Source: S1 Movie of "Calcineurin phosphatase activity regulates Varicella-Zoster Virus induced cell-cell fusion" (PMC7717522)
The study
The authors look for host cell factors that influence how varicella-zoster virus (VZV) affects the cells it infects. They use drugs that act on a cellular phosphatase, calcineurin, in cultured human melanoma (MeWo) cells.

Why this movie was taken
It is the vehicle control (DMSO, no active drug) for a drug-treated movie. A MeWo monolayer expressing LifeAct-tGFP was infected with the recombinant virus pOka-TK-RFP, which carries RFP joined to the viral thymidine kinase; DMSO was added 2 h after infection. Red: RFP, marking infected cells. Green: LifeAct-tGFP, labelling actin filaments in the MeWo cells. Blue: Hoechst 33342, nuclei. Single panel, live confocal microscopy, 20X magnification, one focus of infection. One image every 8 min, from about 24 to 40 h post infection; 114 frames, played at 5 frames/s. No clock or scale bar is visible in the frames supplied. The narrow red and grey strip at the left edge is not explained and is probably not part of the sample.

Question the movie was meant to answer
Under control conditions, what happens over time to the infected cells, their nuclei and actin, and the neighbouring cells?

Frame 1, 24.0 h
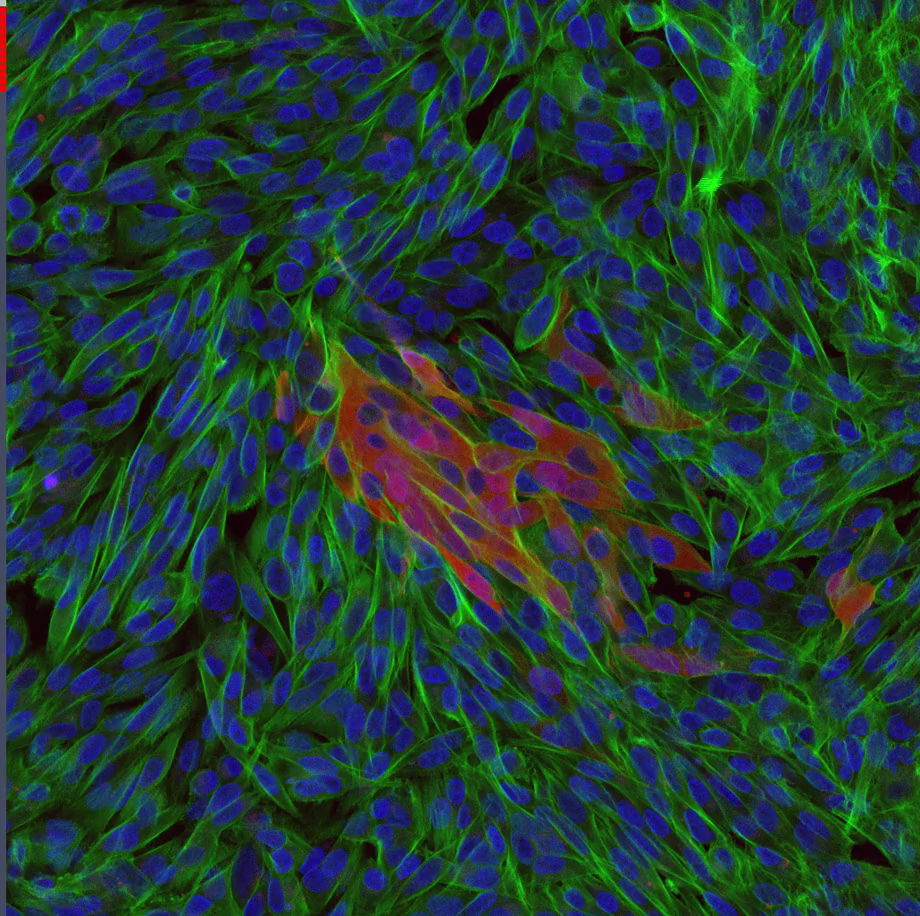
VZV is spreading here through a packed monolayer of MeWo cells, which lie in aligned, spindle-shaped swirls stiffened by the actin cables and cortical actin that LifeAct marks. In other work, VZV in culture passes from cell to cell, with little free virus released (PMC2892511). Viral glycoproteins gB and gH-gL, which drive entry, also reach the surface of infected cells and can fuse them with neighbours into multinucleated syncytia (PMC4038623). Calcineurin is the host phosphatase under test; this DMSO control shows what the virus does while it is left uninhibited.

At 24 h, infection has already passed beyond a single cell. TK-RFP, a viral protein made in the infected cell, fills a compact focus of about thirty nuclei, with a few fainter positive cells nearby, probably infected more recently. Much of the focus keeps its elongated form, and actin still outlines many borders. In places, however, several nuclei share continuous RFP-filled cytoplasm with no clear actin boundary, so limited fusion has probably begun. Some of those nuclei contain RFP while others look dark, perhaps newly incorporated, though overlapping cells could give the same appearance. Nuclei remain mostly oval and scattered, and the surrounding uninfected monolayer looks intact.

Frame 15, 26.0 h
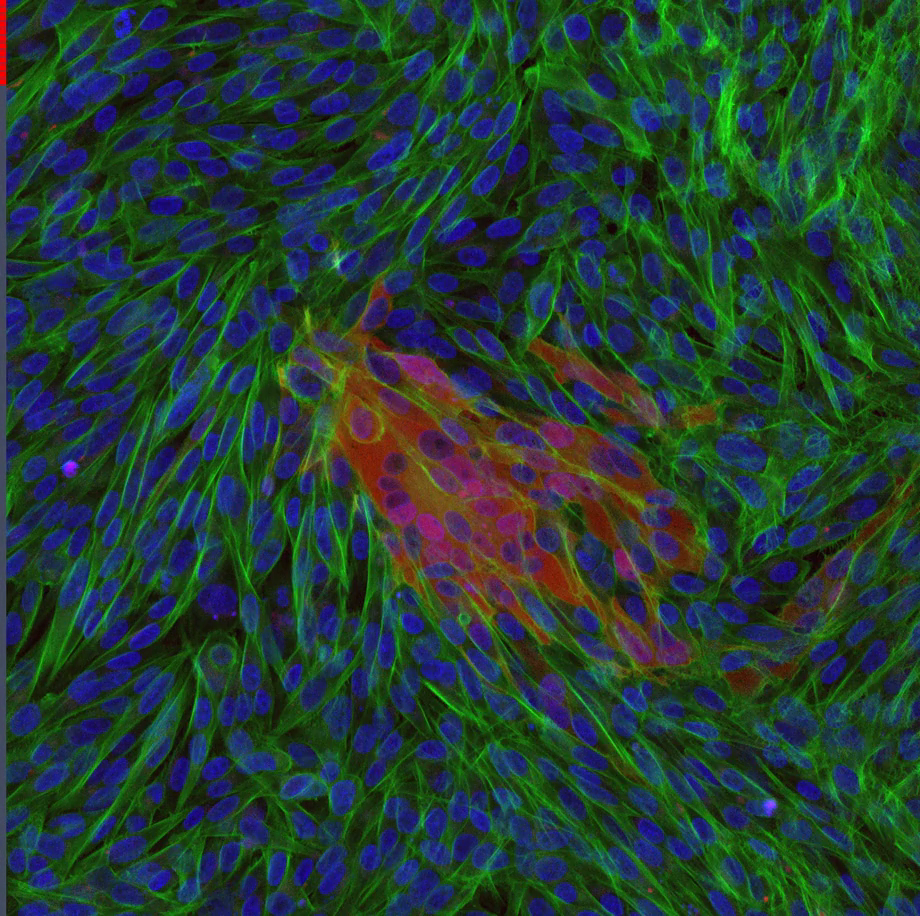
The infection is moving from cell-to-cell spread toward open syncytium formation, and the focus grows partly in abrupt steps that cell fusion best explains. Between 24.0 and 24.1 h, an RFP-negative patch at its lower right, holding about four nuclei, fills with TK-RFP within one 8-min interval while those nuclei stay dark. New viral expression would probably be too slow, so the cytoplasms have most likely mixed through membranes fused by gB and gH-gL.

A second step catches a dividing cell. An RFP-negative neighbour on the lower-left flank rounds up with a metaphase plate at 25.1–25.4 h, then fills with RFP by 25.6 h with its chromosomes still condensed. The plate fades without visible separation, so fusion probably interrupted this division.

In the centre and along the left flank, the actin borders that separated spindle-shaped cells have thinned or vanished, leaving a broad sheet of RFP-filled cytoplasm around many nuclei. Where membranes merge, cortical actin loses the boundary that organised it. RFP-poor nuclei lie beside RFP-rich ones there, probably because cytoplasmic TK-RFP mixes faster than it enters newly acquired nuclei. RFP also appears at the upper tip and toward the isolated infected cells on the right, while actin alignment persists elsewhere.

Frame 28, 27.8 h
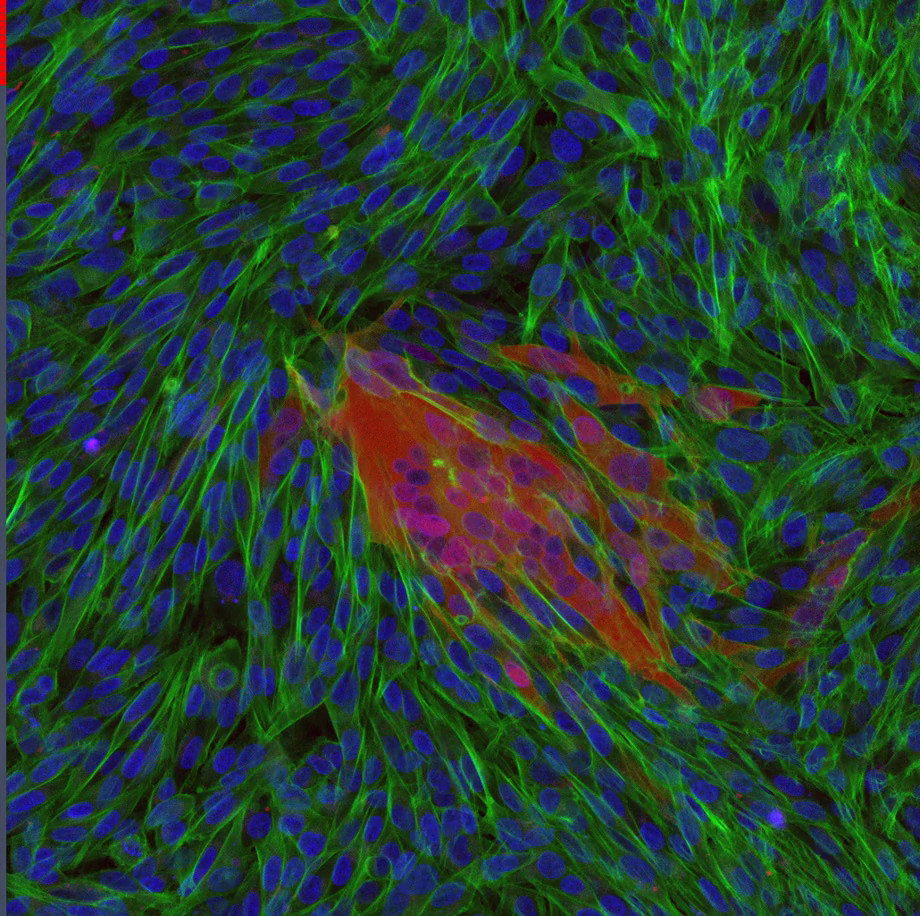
The infected cells are now merging into one organised syncytium. Through the centre and upper left of the focus, more of the internal actin borders have disappeared. Nuclei that were spread through the focus are packing into a central cluster, leaving broad, nearly nucleus-free cytoplasm toward the upper tip. Diffusion alone seems unlikely to sort nuclei this way; microtubule motors probably pull them together, as in other virus-induced syncytia, though neither is labelled here. By 27.8 h, short bright actin clumps lie among the nuclei, perhaps remnants of collapsed borders. More clustered nuclei now contain TK-RFP, which fits gradual import after fusion, though several along the left flank still lag.

Fusion remains uneven: actin still separates elongated infected cells on the right and lower flanks. RFP strengthens in the separate upper-right group and appears in a cell just left of the tip, so infection is also extending outward. The surrounding monolayer stays aligned; a small gap opening among RFP-negative cells to the lower left is probably local retraction.

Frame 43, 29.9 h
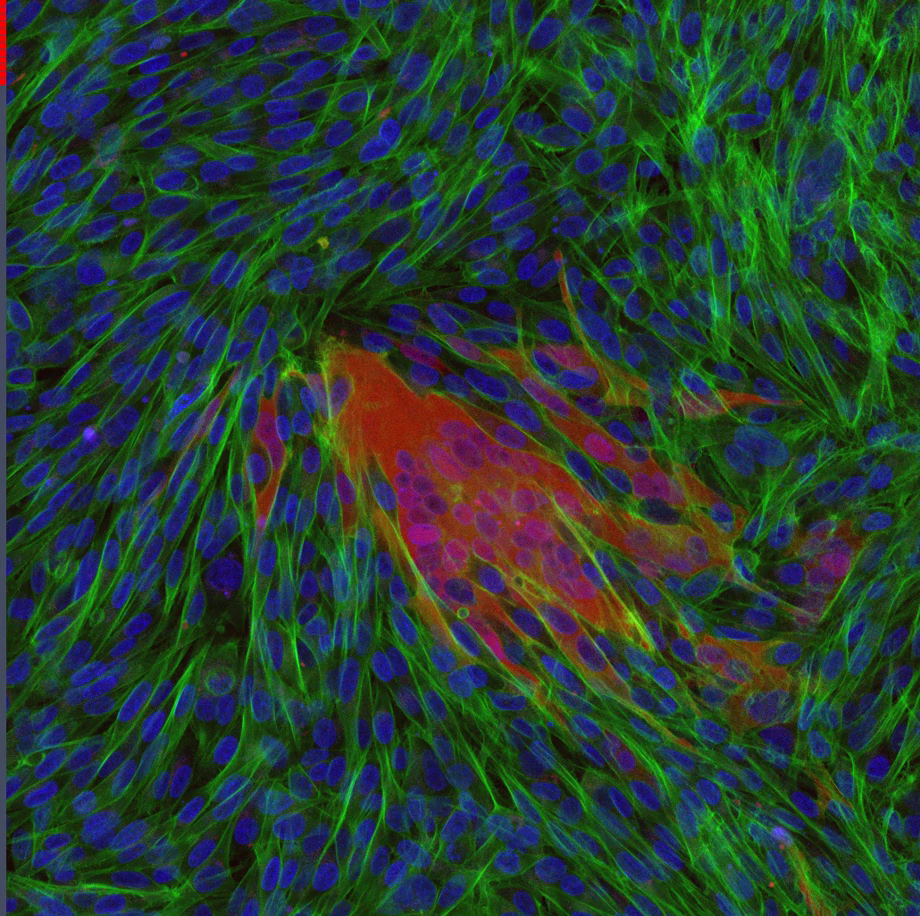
The syncytium is consolidating while infected cells at its margin reach outward. Its nuclei now form a denser central mass, and most of the clustered ones contain TK-RFP. The RFP-poor nuclei on the left flank and in the centre have gained RFP but only partly: by 29.9 h they hold roughly half to two-thirds of the signal in the cytoplasm around them, so TK-RFP seems to enter newly acquired nuclei over hours. The upper tip is smooth, RFP-rich and almost free of nuclei, as expected if nuclei are being drawn inward. The internal actin clumps fade, while actin bundles remain along the flanks, probably a mix of compressed neighbours' fibres and the syncytium's own cortex. On the right, RFP-filled cells form a broader lobe, though actin borders show that fusion is incomplete.

An infected cell in the upper-right group extends a narrow process from a short stub, its tip advancing steadily between RFP-negative cells. This probably creates new contacts, but transmission is not visible. RFP strengthens in the spindle cell left of the tip and in the lower-right cells, probably through newer viral expression or mixing by fusion. The lower-left gap has closed, so that retraction was transient.

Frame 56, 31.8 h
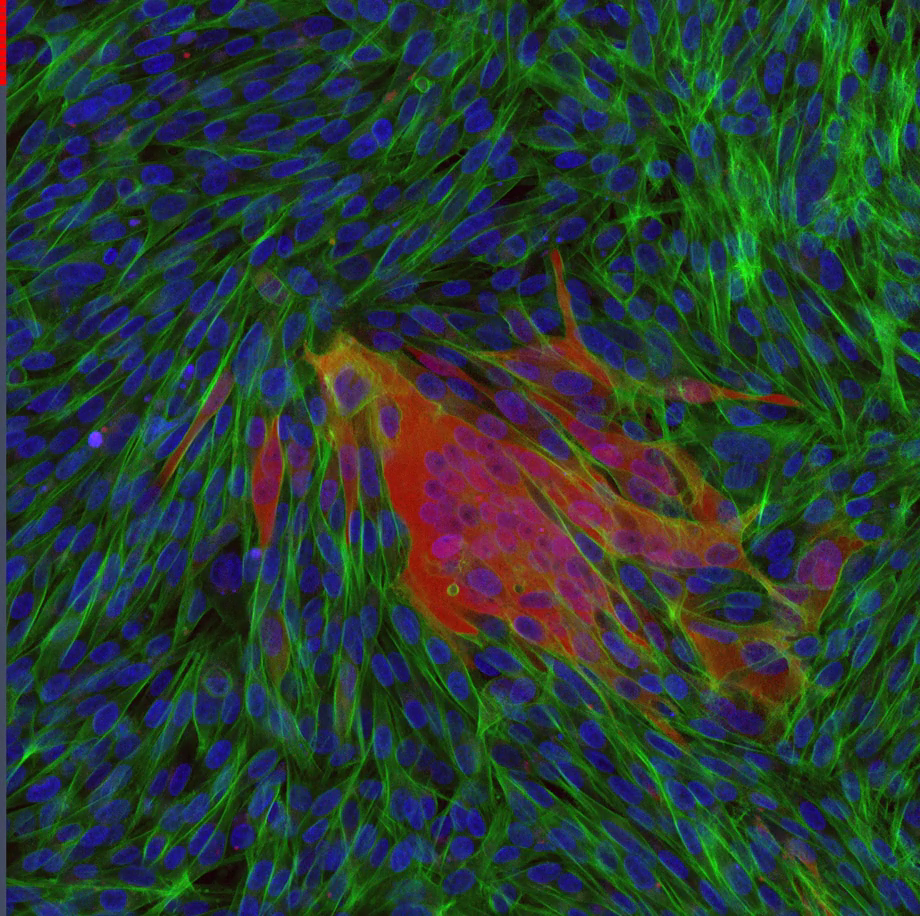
The syncytium is absorbing its flanks. Along the lower left, the actin bundles and spindle-cell borders present at 29.9 h have largely gone by 31.8 h, and RFP-rich cytoplasm now bulges out behind a smooth, rounded edge. The larger, RFP-poor nuclei beside the packed central cluster there probably came from newly fused cells and have yet to import TK-RFP or be drawn inward.

The upper tip changes differently: its bare cytoplasm gives way to an actin-rich region around a large RFP-poor nucleus that had been at the margin. This could be a neighbour being incorporated or one spreading over the syncytium.

To the left, RFP strengthens in several spindle cells still separated by RFP-negative neighbours, supporting spread without full fusion, from infections begun earlier. The upper-right process stops advancing but thickens, especially at its base. In the far-right group, nuclei gather tightly, suggesting a second small syncytium, while RFP rises in the lower-right cells.

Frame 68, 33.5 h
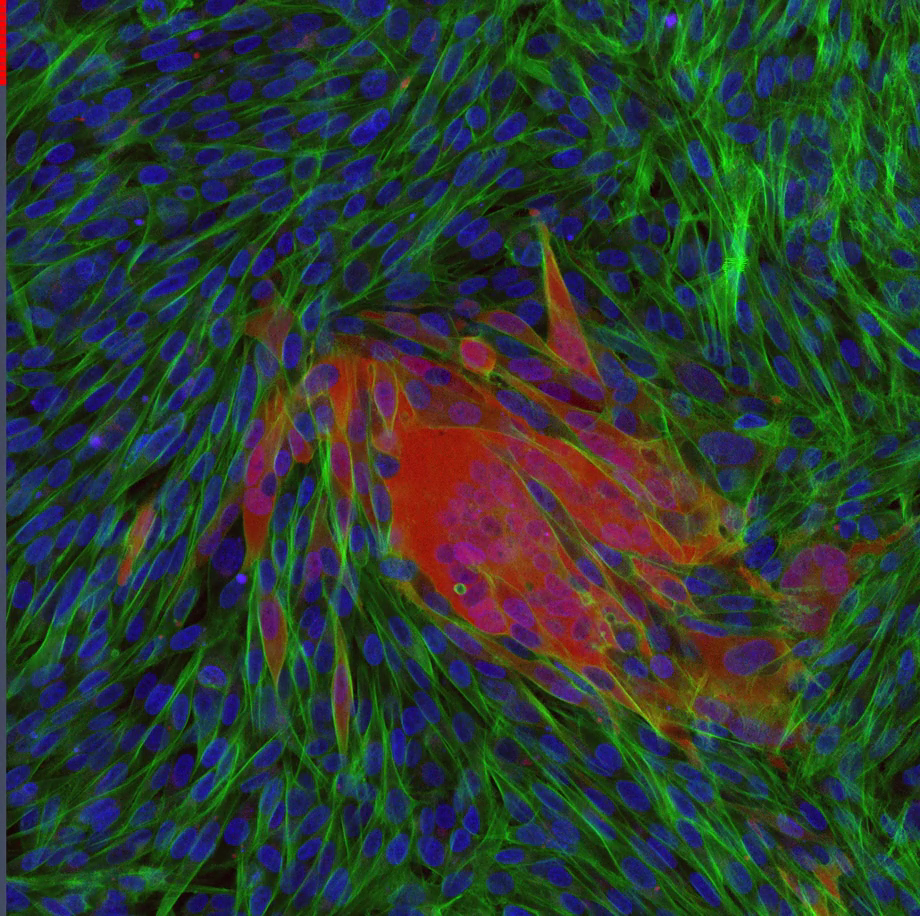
The syncytium is rounding up while smaller infected cells around it stay separate and motile. By 33.5 h its upper margin is a smooth, actin-lined arc, probably under cortical tension, enclosing broad bare cytoplasm beside nuclei that are still clustered. In its lower-right part, an RFP-poor spindle cell draws up around bright actin at about 33.1 h and loses its outline by 33.4 h, leaving actin fragments among RFP-filled cytoplasm. It has probably merged with the syncytium, though death is not excluded. The actin-rich tip, which I suggested might be incorporating, instead resolves into several RFP-positive spindle cells with distinct borders, which argues against full fusion there.

The far-left infected cell shortens abruptly by 32.2 h, its rear drawn away from the focus, then re-extends along its neighbours, as a migrating cell does. In the upper-right group, the narrow process advances again by about 32.6 h and broadens into a wedge containing a nucleus: a cell body following its protrusion. Such motility could carry infection outward, though transmission itself is not visible.

RFP strengthens in more left-hand spindle cells and at the lower-right edge, probably from infections begun earlier. The far-right nuclear cluster tightens further, strengthening the case for a second syncytium.

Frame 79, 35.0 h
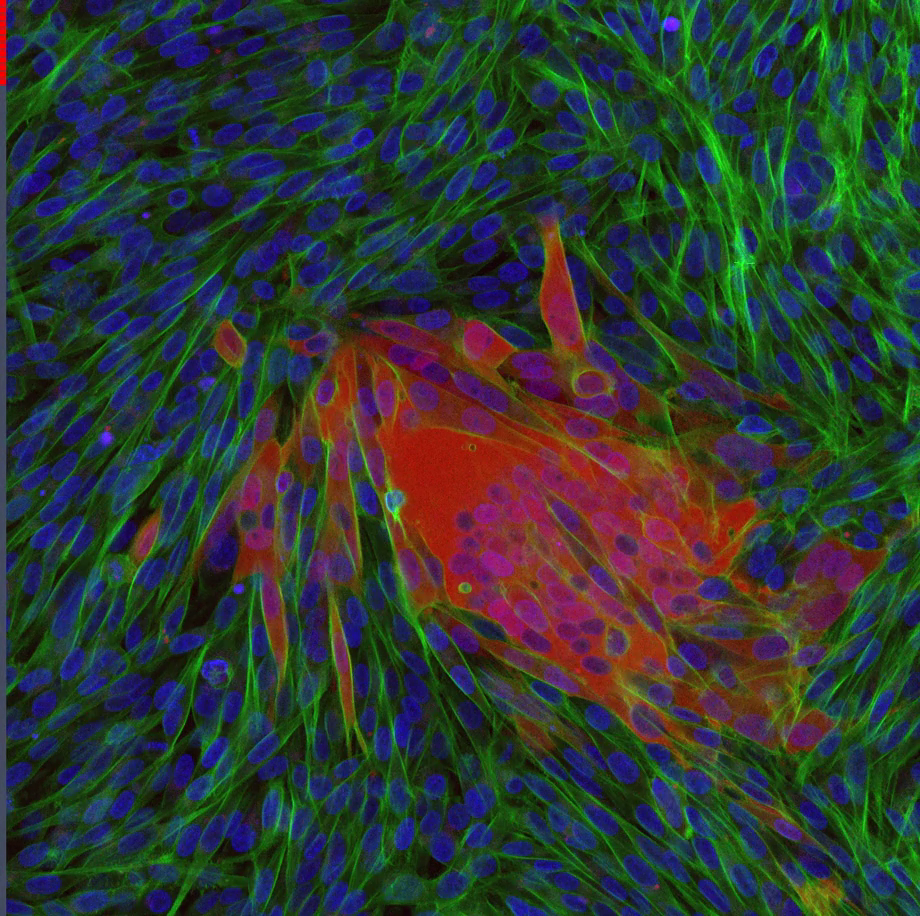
The syncytium is extending toward the lower right as it takes in more cells. Between the central mass and the right lobe, RFP-filled cytoplasm now looks nearly continuous. Some spindle-shaped actin outlines still cross it, so a few cells probably remain unfused or lie over it. The nuclear cluster has become broader and looser, with RFP-poor nuclei among RFP-rich ones toward the lower right, as expected if recently fused cells are adding nuclei faster than they import TK-RFP. The upper-left cytoplasm stays bare, so the nuclei remain polarised.

Peripheral infected cells are becoming more independent. The upper-right wedge cell pulls in its rear while its tip holds, completing a migratory step away from the focus. The infected cell at the upper left stretches outward near 34.5 h, then draws into a compact oval. Among the left spindle cells, several nuclei, including RFP-poor ones, now seem to share cytoplasm, perhaps the start of local fusion. A small RFP-poor cell at the syncytium's left edge contracts with bright actin, possibly dying or rounding for division.

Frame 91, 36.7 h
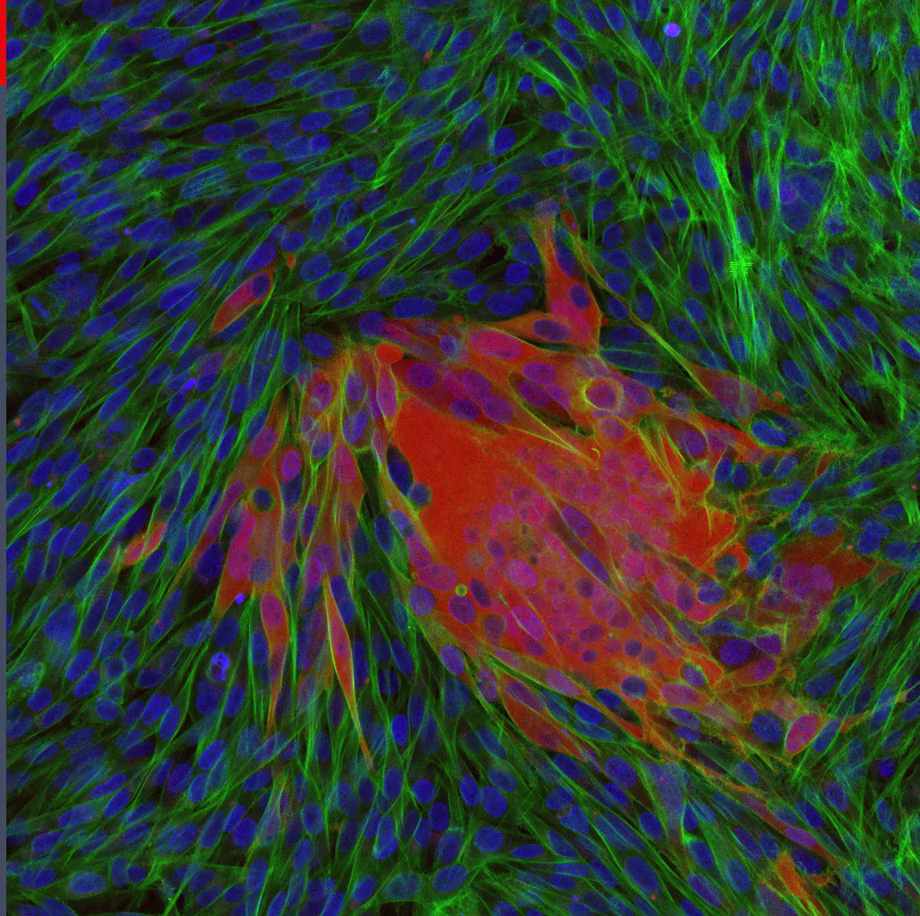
The syncytium is still absorbing its margins, and a migrating infected cell has apparently fused too. Along the lower-left flank, spindle-cell borders fade and large, RFP-poor nuclei now lie in RFP-filled cytoplasm, as expected just after fusion. At the lower right, a nucleus ringed by actin at 35.0 h loses its ring by about 35.5 h and lies free among the others, as if that cell's cortex had dissolved on merging. Part of the upper actin arc also disappears, as bare cytoplasm reaches the cells above. The central nuclei increasingly surround a granular patch with actin specks, perhaps a shared organelle or microtubule-organising region, though neither is labelled.

The upper-right wedge cell broadens from about 35.9 h into a larger RFP-filled body containing RFP-poor nuclei. Fusion with neighbours is likely, so its independence at 35.0 h was temporary, and migration probably helped it reach new partners. The upper-left oval cell instead re-extends by about 35.9 h and aligns with its neighbours, still separate.

The contracted cell on the left edge relaxes after about 36.3 h: its bright actin fades and its nucleus slides along the margin beside RFP-filled cytoplasm. It forms no mitotic figure, so division is unsupported. Tiny Hoechst specks trail behind the nucleus, so some DNA damage is possible, but it stays largely whole and the cell may be joining the syncytium. A new RFP-filled sphere without an evident nucleus near the upper tip is probably a bleb.

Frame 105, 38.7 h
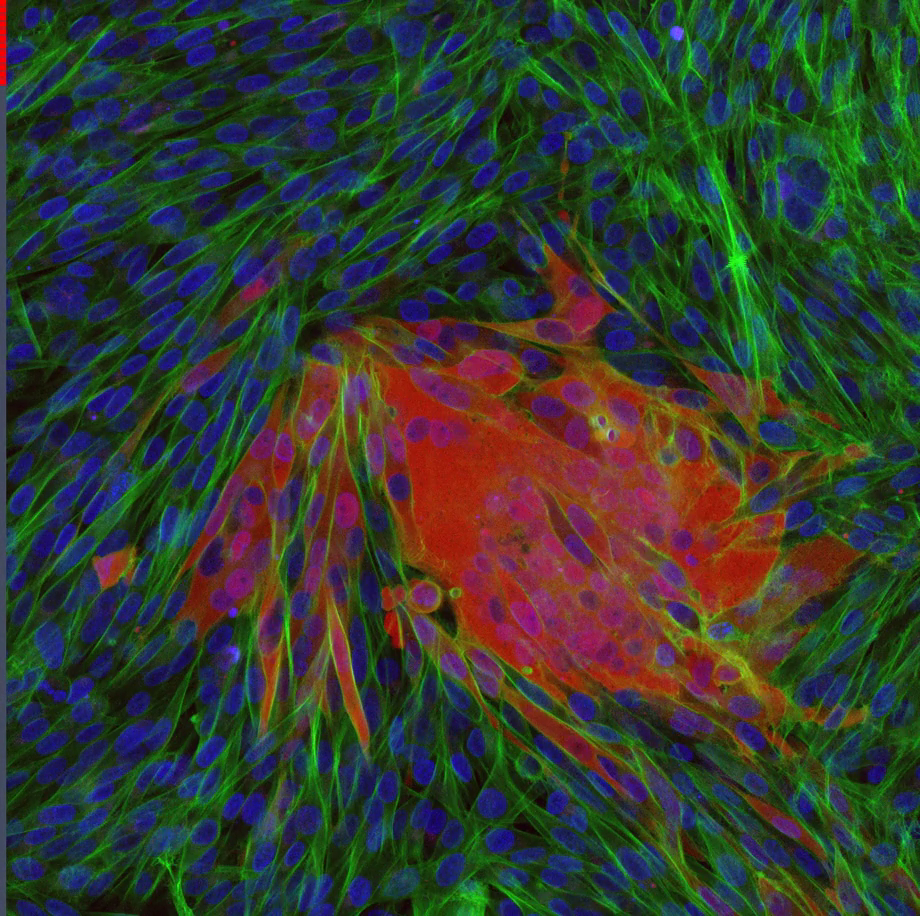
The syncytium keeps fusing while its margins start to fail. Among the left spindle cells, where several nuclei already share cytoplasm, an RFP-negative cell fills with TK-RFP within one 8-min interval at 37.2 h. Its nucleus is still dark at 38.7 h, so cytoplasm mixes in minutes while TK-RFP enters the nucleus far more slowly. The nucleus of the contracted left-edge cell now lies in RFP-filled cytoplasm and moves toward the cluster, so that cell has probably fused. About 38.4 h, three RFP-containing nuclei enter the bare cytoplasm from its upper edge.

At about 38.2 h the lower-left margin begins to peel away; by 38.4 h a piece has rounded into an actin-ringed body with two nuclei, beside RFP-filled lobes without evident nuclei. Two nuclei suggest a torn-off part of the syncytium. Cortical tension probably outpulled adhesion, and the blebbing suggests damage.

On the opposite flank, nucleus-free cytoplasm bulges rightward behind an actin-lined edge. Just beyond it, a spindle cell beside the far-right syncytium shrinks at 38.4 h, and its nucleus breaks into bright clumps by 38.7 h, as in apoptosis. Across the centre, two spindle cells keep their actin outlines, so they remain unfused or overlie the syncytium. The far-left infected cell contracts by about 37.7 h, and the upper-right cell withdraws its leading tip, leaving thin RFP-positive remnants.

